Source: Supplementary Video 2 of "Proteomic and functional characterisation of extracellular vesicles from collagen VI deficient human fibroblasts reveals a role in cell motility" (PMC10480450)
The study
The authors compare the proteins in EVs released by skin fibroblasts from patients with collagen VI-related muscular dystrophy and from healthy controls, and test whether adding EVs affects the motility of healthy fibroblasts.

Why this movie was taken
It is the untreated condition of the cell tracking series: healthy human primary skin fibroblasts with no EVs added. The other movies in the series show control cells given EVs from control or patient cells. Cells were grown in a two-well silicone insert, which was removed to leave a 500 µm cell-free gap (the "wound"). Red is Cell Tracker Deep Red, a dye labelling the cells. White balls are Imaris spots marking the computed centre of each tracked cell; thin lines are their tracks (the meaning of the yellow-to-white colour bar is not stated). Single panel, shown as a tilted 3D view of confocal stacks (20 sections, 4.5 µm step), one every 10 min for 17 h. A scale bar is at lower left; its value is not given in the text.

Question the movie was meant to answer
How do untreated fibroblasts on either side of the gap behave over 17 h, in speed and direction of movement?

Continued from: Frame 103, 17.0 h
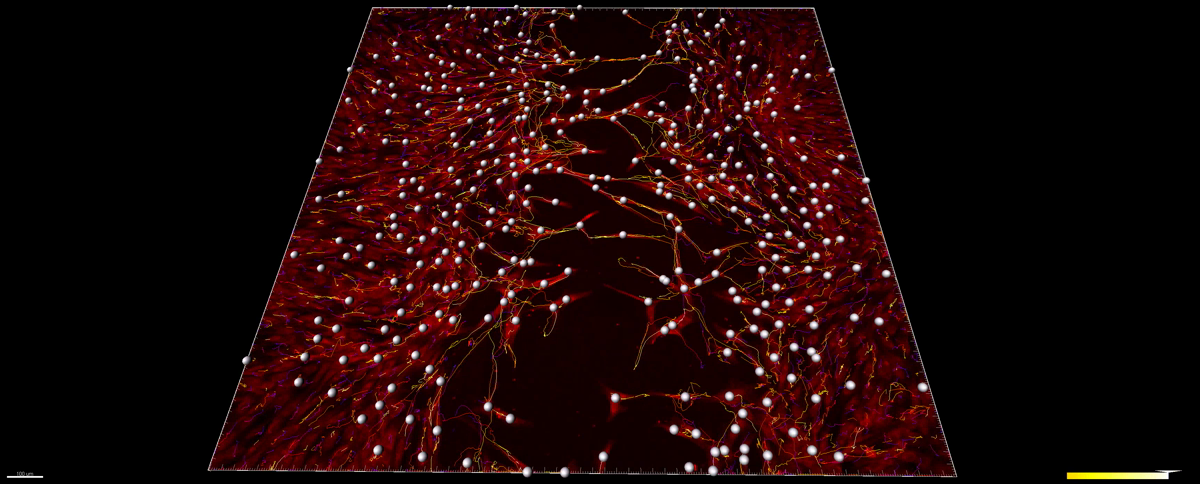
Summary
Border fibroblasts migrate into a cell-free gap, probably by protruding where contact is missing, gripping the substrate and contracting. Crowded neighbours behind them mostly jostle in place. At 0.0 h the gap held no cell bodies. From the first hour the outer row of both margins, dense and looser alike, crept gapward at roughly 10 µm/h, while cells more than about 80 µm behind hardly advanced. By 2.5 to 3.8 h individual leaders were leaving both margins. Between 6.0 and 10.3 h stretched leaders, often trailed by files, pushed toward or past mid-gap in bursts separated by pauses, and by about 10.3 h one far strand appeared continuous from side to side. From about 12.5 h some cells advanced while others withdrew, one of them recoiling soon after touching another leader. At 17.0 h thin cell bridges crossed parts of a gap that remained open, especially nearer the viewer. The interior streams kept their alignment without visible shared drift. Closure was therefore individual and edge-led. A few interior cells rounded up brightly for 10 to 30 minutes, and some then gave way to paired bodies or spots; these may be divisions, but none can be confirmed. Fewer interior spots probably mean lost detection as Cell Tracker dimmed.

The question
The movie answers this largely. Direction is clear in outline: untreated edge fibroblasts from both sides move mainly into the gap, but some slide along it or retreat, and interior cells show no common heading (compare 0.0, 8.2, 12.5 and 17.0 h). Speed can be estimated once the tilt is corrected, taking the field as about 1,550 µm wide, which agrees with the drawn 100 µm bar and a gap of about 500 µm. Cells in the gap shift about 17 µm in a typical hour and more than 40 µm in the fastest tenth, with leaders near 50 µm/h in bursts. Interior cells shift about 7 to 8 µm in an hour, part of it probably localization error, with a mean gapward bias of only 1 to 1.5 µm/h. Split or missing spots and an unexplained colour bar keep these values approximate. This is one untreated field, so it cannot show any effect of EVs without the companion movies.

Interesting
First, cells repeatedly follow existing strands. At the nearest pocket, a thin process pointed into the gap by 8.2 h, and a body advanced along it between 11.3 and 12.2 h. On the dense margin, a follower took over the tip of a strand as its leader turned away (8.2 to 10.3 h). Processes or deposited matrix may guide followers. I am moderately sure of the pattern, less so of the cause. Fibronectin and collagen VI staining, or laser-cutting a strand, would test it.

Second, some looser-margin cells retreat, and perhaps not all for the same reason. One begins to back away by about 13 h without a visible collision, so weak front adhesion or contraction toward an attached rear could explain it. Another met the leader nearest the viewer at 13.7 h, lost the contact by 15.0 h and then recoiled at near 100 µm/h. In the mid-gap strand a cell put out a new process away from a fresh contact. Both resemble contact inhibition of locomotion, in which protrusions collapse at a contact and new ones form elsewhere (PMC4509518). I am fairly sure of the movements, but the cause is a guess from few encounters. Paxillin imaging, traction force microscopy and counting outcomes of many collisions would help.

Third, bridges form mostly in the half farther from the viewer, while the nearer half stays open: about twice as many cell centres lie well inside the gap in the far half at 17.0 h. Both margins were looser in the near half at the start, so local density, alignment or substrate condition might set how readily leaders emerge. My confidence is low from one field; replicate wounds with controlled seeding density and nuclear labels would test it.

